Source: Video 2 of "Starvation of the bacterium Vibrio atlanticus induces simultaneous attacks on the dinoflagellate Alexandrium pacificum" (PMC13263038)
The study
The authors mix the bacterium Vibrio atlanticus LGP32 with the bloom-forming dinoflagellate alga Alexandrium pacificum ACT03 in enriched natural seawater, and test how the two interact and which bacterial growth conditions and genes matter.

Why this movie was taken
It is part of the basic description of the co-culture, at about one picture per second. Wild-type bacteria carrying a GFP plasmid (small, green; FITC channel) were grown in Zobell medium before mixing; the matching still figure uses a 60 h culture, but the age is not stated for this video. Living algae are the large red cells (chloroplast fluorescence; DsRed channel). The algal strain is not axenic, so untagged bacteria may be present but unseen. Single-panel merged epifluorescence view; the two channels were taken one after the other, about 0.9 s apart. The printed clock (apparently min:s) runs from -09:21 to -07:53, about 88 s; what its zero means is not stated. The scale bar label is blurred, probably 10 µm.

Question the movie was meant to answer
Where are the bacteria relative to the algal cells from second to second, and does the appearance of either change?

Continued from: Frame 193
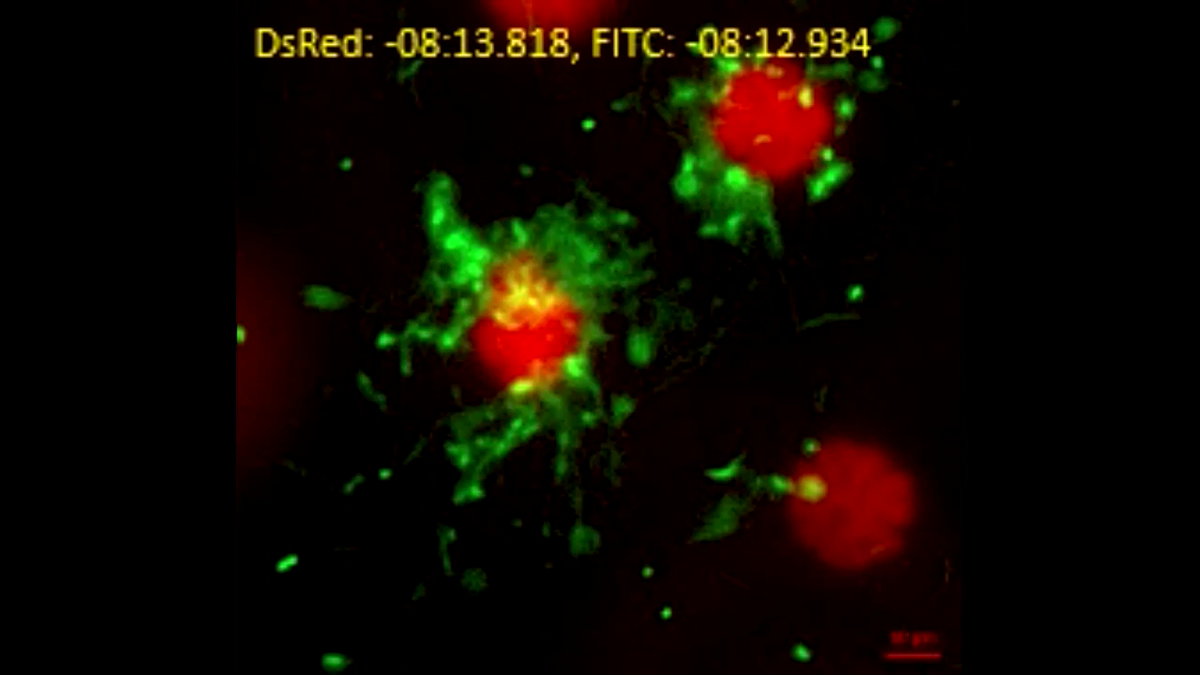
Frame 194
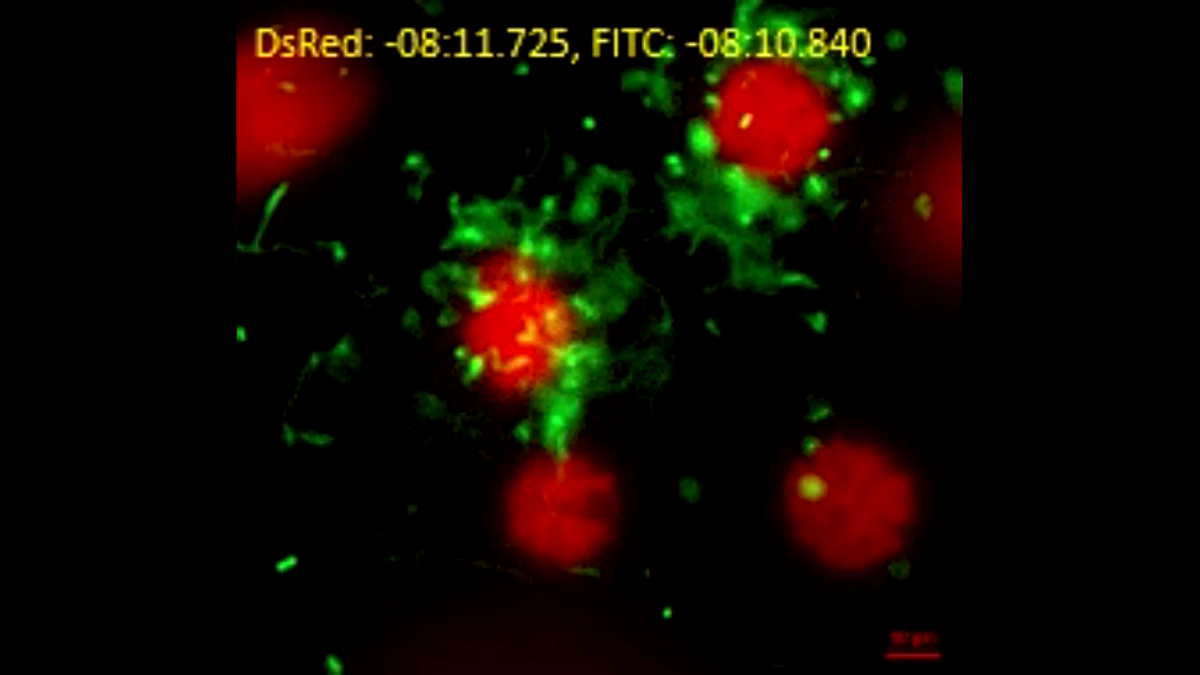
The bacteria around the middle alga pull in or shed their long arms within about two seconds, leaving a thinner, patchier crowd, while those at the wedge-shaped alga build a larger mass on its facing side. Some cells have probably switched targets, although no individual can be followed across. The two algae now hold nearly equal numbers of the same swimmers.

A new alga has arrived beside the middle one, and a dense strand of bacteria points toward it. Its flagellar flow may have drawn the strand out, but the newcomer gathers no crowd of its own. Contact is uncertain because the channels were taken 0.9 s apart and it may have moved.

Bacteria overlapping the middle alga leave short, curled traces, which fit cells swimming over or under it during the exposure rather than lying fixed inside. Its chloroplasts have not dimmed; they remain far brighter than before the swarm arrived. The third alga's few visitors have mostly gone while its fixed spot stays, so again no recruitment followed.

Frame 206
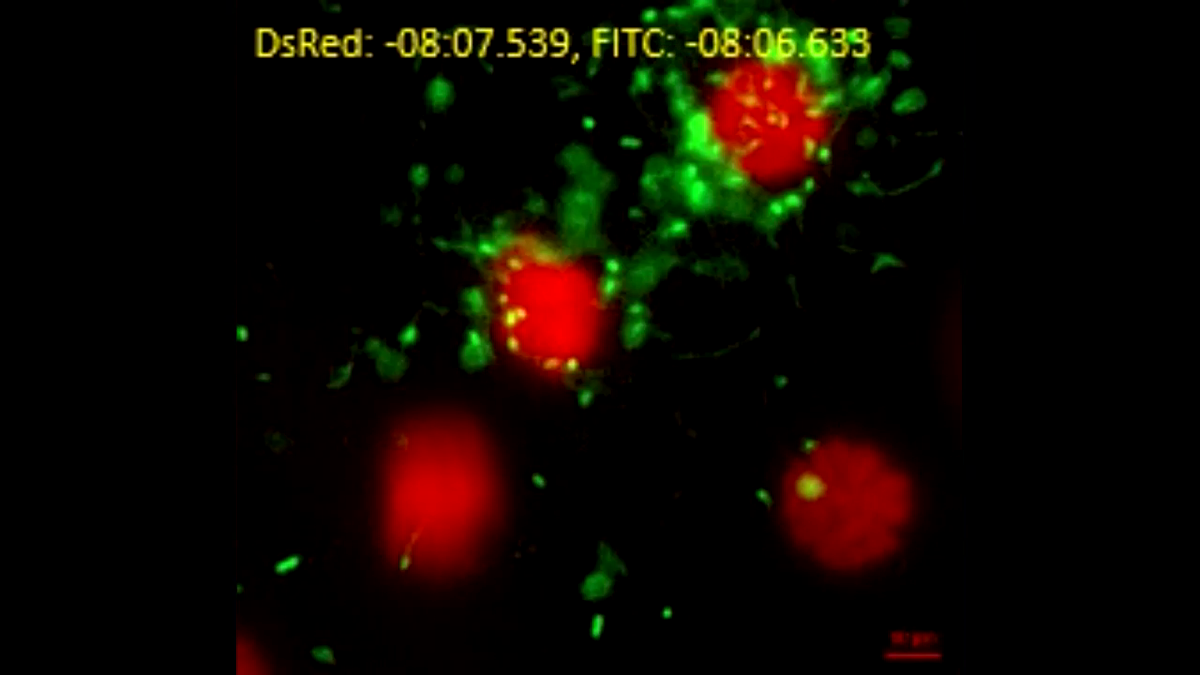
The bacteria now favour the wedge-shaped alga again, reversing the switch seen about a minute ago. Around the middle alga they first loosen into arms and clumps, with one curved streak reaching toward the wedge-shaped alga, then thin within about two seconds to scattered cells and a row of small spots along its margin. Meanwhile the wedge-shaped alga's crowd tightens against its near side and more rods overlap it. Some swimmers have probably transferred, though others may have left the focal plane.

The middle alga also shifts about 6 µm toward the wedge-shaped one, mostly in those last two seconds, with a blurred alga on its opposite side. That visitor's flow may have pushed the alga and stripped its bacteria; weaker attractant release is the alternative. The earlier newcomer's strand has gone, so it was not lasting contact.

With little cover left, the middle alga's chloroplasts shine evenly and about 60% brighter than at the start. The brightening thus outlasts the crowd, which fits a lasting change in the alga, perhaps impaired photosynthesis returning more absorbed light as fluorescence. Its marginal spots could be brief attachments, but one time point cannot tell. The third alga, never crowded, keeps its original brightness.

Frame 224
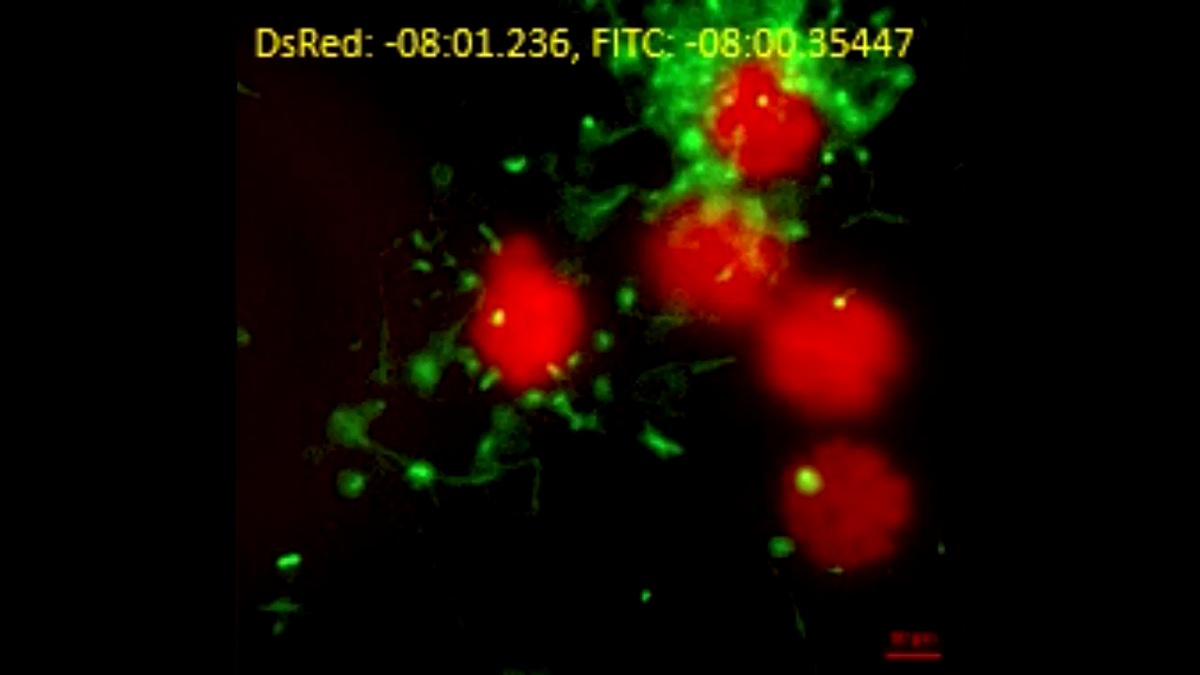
The bacteria consolidate on the wedge-shaped alga, strengthening the switch back to it. Within about four seconds their loose group becomes a dense, streaky crowd that then trails into the gap, while the middle alga loses most of its remaining cover. In the last two seconds two touching algae, slightly out of focus, arrive in that gap, and the crowd's bulk now lies on the wedge-shaped alga's far side. Their flow or bulk probably pushed it there, although the bacteria could have moved themselves. Bacteria overlap mainly the newcomer nearest the crowd, and the 0.9 s channel delay leaves contact unproven.

Most of the middle alga's marginal spots are replaced within two seconds, but one near its edge has kept its place on the cell for about four seconds, even as the alga slipped back several micrometres, so it is a candidate for attachment. Some swimmers regroup loosely on the side away from the newcomers, so this alga probably still attracts weakly.

The wedge-shaped alga's chloroplasts look narrower only because GFP covers part of them; the chlorophyll outline holds its width as the newcomers arrive. The third alga stays uncrowded, but its fixed spot has brightened after a neighbouring bacterium seemed to stream into it, as if this is a bacterial clump gaining members.

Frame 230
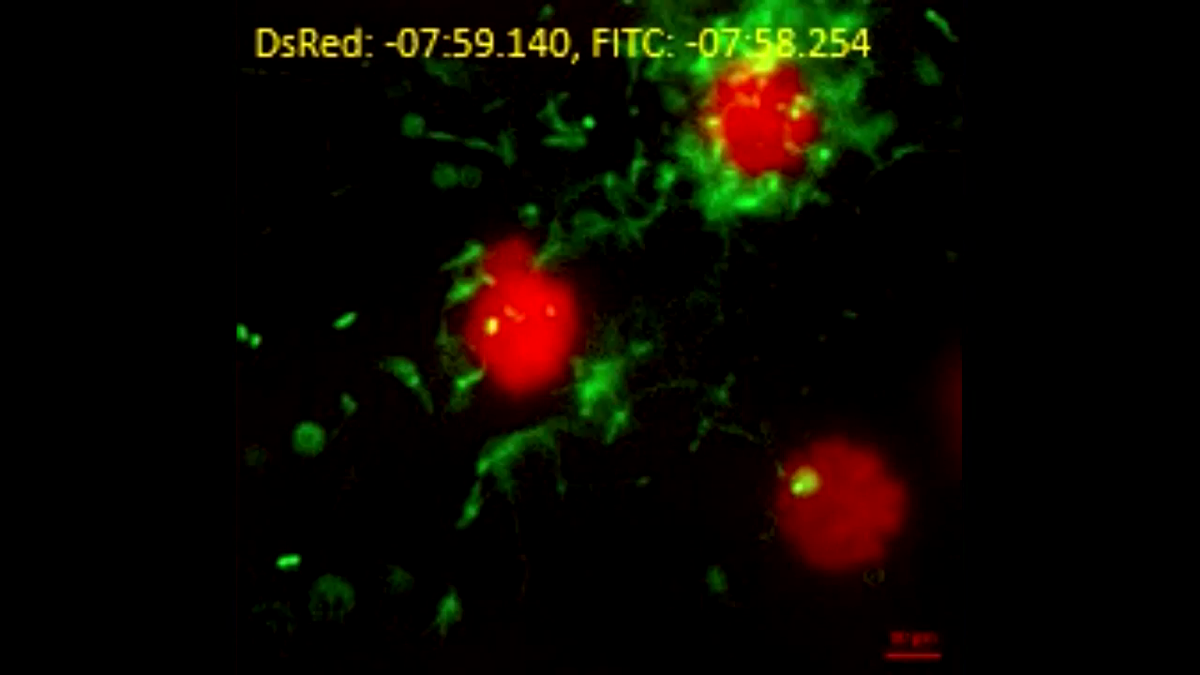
The bacteria close back around the wedge-shaped alga within about two seconds of the touching pair leaving, rebuilding a dense cap on the side the pair had occupied. This supports temporary displacement by the visitors around a source that persists at this alga. The bacteria that overlapped the nearer visitor left no crowd in the gap, and none is seen following it, so that overlap probably reflected crowding or depth rather than recruitment.

The middle alga still holds a second, weaker gathering: a clump and a streaky strand lie beside it, and loose cells bridge to the main crowd. The spot near its edge has again moved with the alga as it shifted slightly, as it has for about six seconds, which strengthens the case for attachment.

The wedge-shaped alga's chlorophyll outline is unchanged now that the visitors have gone, so the apparent narrowing was overlying GFP rather than contraction; its fresh mottling coincides with overlapping bacteria. Both crowded algae stay much brighter in chlorophyll than the third, which keeps its fixed spot and remains uncrowded.

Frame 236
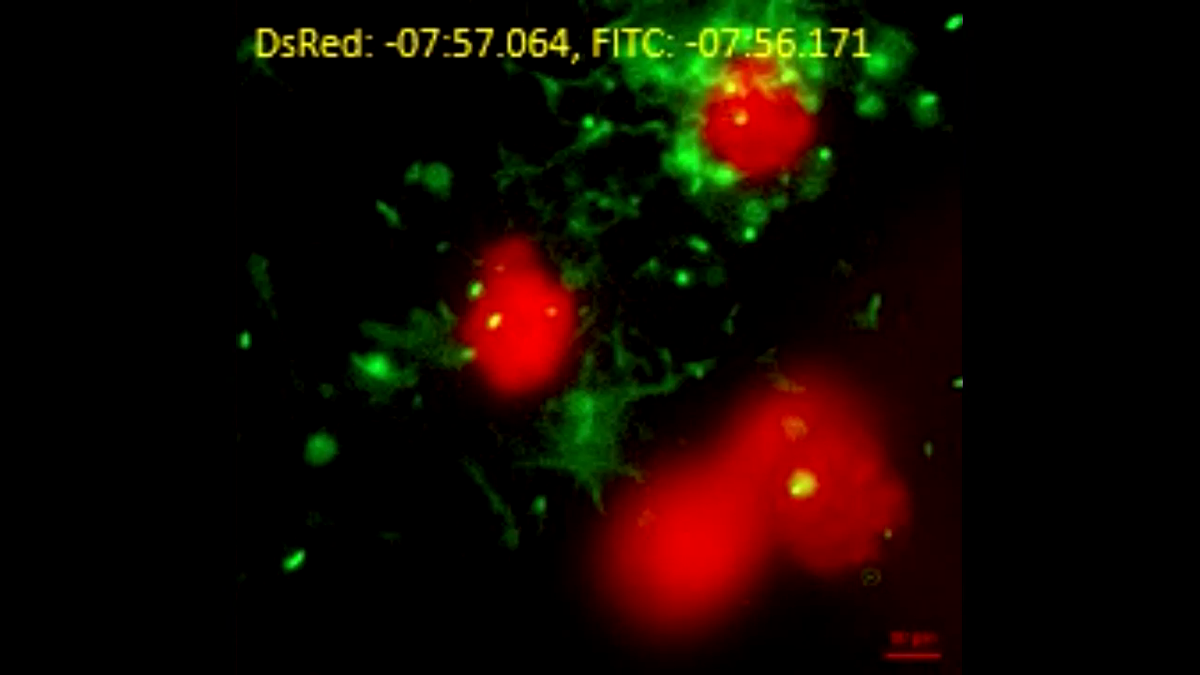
The bacteria keep the wedge-shaped alga as their main target, but within about two seconds they open up the cap they had just rebuilt on its gap-facing side. The densest cells now lie on its far side and toward the middle alga, with separate, partly out-of-focus cells scattered elsewhere. Two blurred algae, perhaps the returning pair, have arrived over and beside the third alga. Their flow may have loosened the cap, but they are some distance away, so spontaneous swimming is as likely.

The middle alga still holds its weaker gathering, now a loose group on one flank and a spreading, streaky clump on the other. The spot near its edge has kept its place on the cell for about eight seconds, and a fainter one persists from two seconds ago, which strengthens the case for a few attached cells; their depth, and hence entry, remains unknown. Its chloroplasts stay even and much brighter than before the swarm.

The visitors pass the third alga without drawing a crowd, and its fixed spot remains.

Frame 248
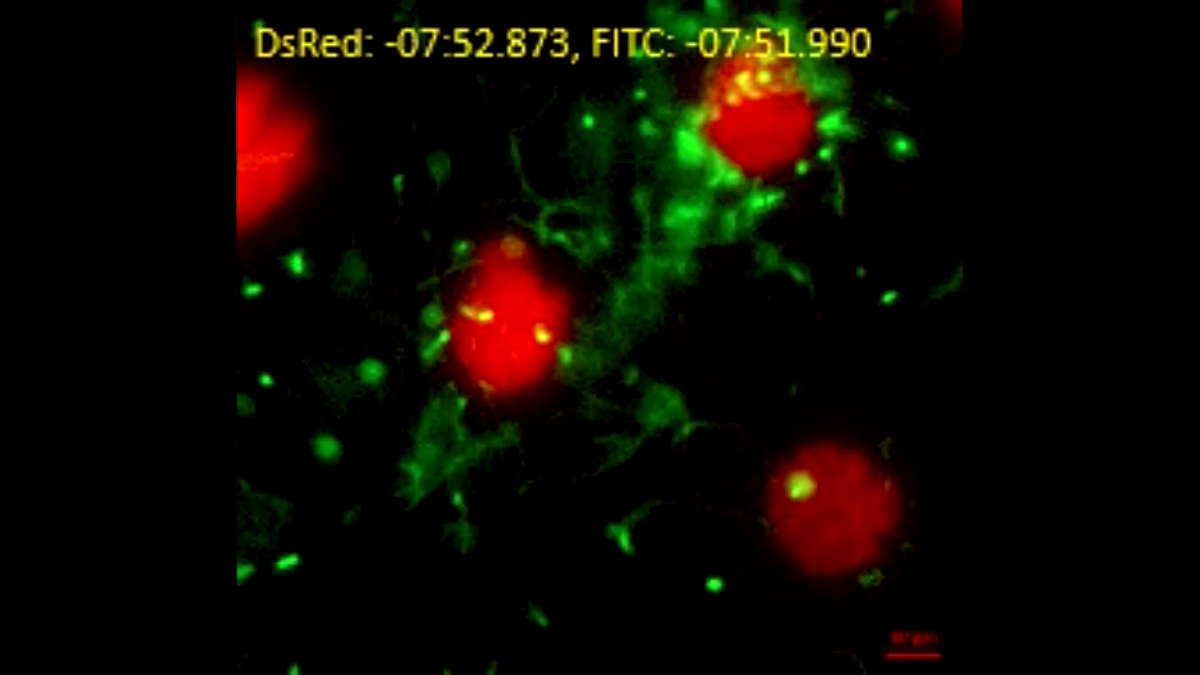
The bacteria keep the wedge-shaped alga as their main target, but in the last two seconds separate cells and clumps merge into a broad bridge reaching the middle alga. Both algae probably still release attractant, so swimmers accumulate between them. The bridge appears as a blurred visitor leaves from between the middle and third algae, so returning flow may also have helped draw it out. The middle alga keeps weaker clumps, rearranged around its flanks.

Rods densely overlap part of the wedge-shaped alga's chloroplasts, without dimming the chlorophyll signal beneath them.

On the middle alga the fainter candidate spot has vanished and a brighter one now lies elsewhere. The main spot has stayed within about 2 µm of its place on the cell for over twelve seconds, although it now looks elongated or paired, so one or two bacteria are probably attached; entry cannot be judged.

The third alga keeps its fixed spot, which moves with it by about 3 µm, and stays uncrowded after the visitors leave. Over about 88 seconds the movie shows selective, shifting swarms. The middle alga's chlorophyll brightens by about 60% and the wedge-shaped one's by about 40-50%, against no change in the third. Neither entry nor lysis is demonstrated.

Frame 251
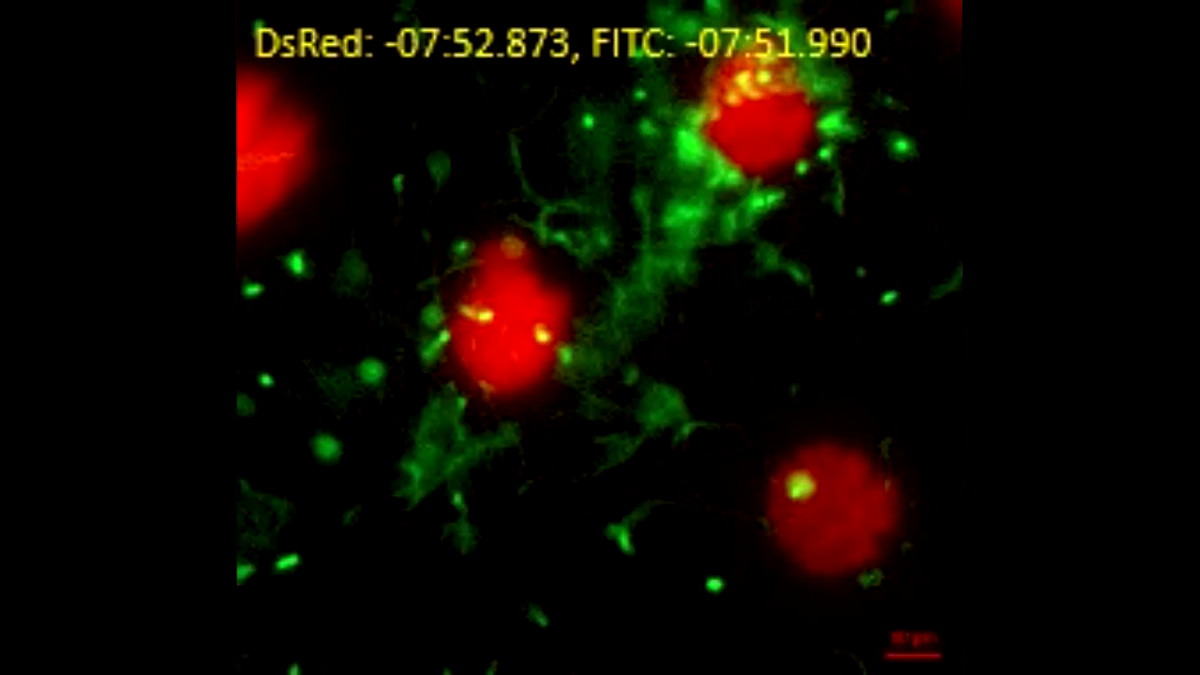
The system shows no new behaviour here: the printed clock has not advanced, and every bacterium and alga, including fast swimmers and out-of-focus cells, is exactly where it was, so this is the same moment held on screen. The bacteria's apparent stillness is therefore not evidence that they have stopped swimming or attached. In particular, the spots over the middle alga gain no further support as lasting contacts, and the bridge between the two attractive algae cannot be called stable.

The last recorded state remains a dense crowd on the wedge-shaped alga, a bridge and weaker clumps reaching the middle alga, and an uncrowded third alga with its fixed spot. What the bacteria do next, and whether either crowded alga is later harmed, lies beyond this recording.

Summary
*Vibrio atlanticus* cells probably swim up gradients of organic matter leaking from particular *Alexandrium* cells, though the movie measures neither attractant nor chemotaxis. At -09:21, GFP-tagged bacteria already bordered a wedge-shaped alga, and by -09:10 this crowd had about doubled. By -09:02 most had shifted to a neighbouring alga, and GFP there peaked near -08:52. Until about -08:12 this swarm repeatedly tightened, broke into arms and closed again, sometimes as passing algae probably stirred the water. A second group then grew at the wedge-shaped alga, which became the main target again by -08:07. At -07:53 a broad bridge joined the two. Changes within seconds fit swimming and redistribution, not division or a fixed biofilm. A third, nearly stationary alga never drew a crowd, and passing algae gathered no lasting crowd. Meanwhile both crowded algae changed: chlorophyll fluorescence rose by about 60% in the middle alga, after the swarm reached it, and by about 40-50% in the wedge-shaped one, but not in the third. Neither entry nor lysis was seen.

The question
The movie answers where the bacteria are clearly, at population level. They concentrate around two algae, one after the other and then together: the wedge-shaped alga at -09:21, its neighbour at -08:49, both unequally at -08:22, and mainly the wedge-shaped one again at -08:01 and -07:53. The crowd there is partly cut off by the field edge. New pictures come only about every 2 s, so swimming bacteria cannot be followed individually, and overlap cannot separate attachment, entry or different depth, especially with a 0.9 s channel delay.

Appearance changes in both partners. For the bacteria, single rods, streaks and dense masses interchange, reflecting movement, focus and crowding. The crowded algae brighten steadily, do not shrink, and the middle one develops a side lobe; turning may explain some outline changes. Mottling is GFP overlying the chloroplasts, whose signal is not weaker beneath. Whether the bacteria cause the brightening is not shown.

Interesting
1. Attraction switches between neighbours and back within 88 seconds. Algal release may be intermittent, or stirring may redirect plumes. The switching is certain, its cause is not. Test chemotaxis and motility mutants, with flow-tracing beads and a membrane-leak dye.

2. Chlorophyll brightening goes with being swarmed. The middle alga was steady until bacteria arrived, and both algae stayed bright when most left. In another movie of this co-culture, an already notched alga also brightened by about half as a swarm formed and stayed bright after it thinned, while three unswarmed neighbours did not. Blocked photosynthesis is one possible cause: another algicidal bacterium inhibits *A. tamarense* photosystem II much like the inhibitor DCMU, over hours (PMC4585090). The association is clear, the cause unknown; the wedge-shaped alga was misshapen at the start, so weakened cells may attract swarms. Test photosynthetic yield and a viability dye before and after bacteria arrive, with cell-free bacterial supernatant as comparison.

3. The third alga's round spot moves with the cell and grows brighter in GFP after a neighbouring bacterium seems to join it near -08:05, yet no swarm follows. It is probably an attached bacterial clump, though an autofluorescent inclusion is not excluded. Attachment alone may not trigger recruitment. Test bacteria-free algae, untagged bacteria and confocal sections.

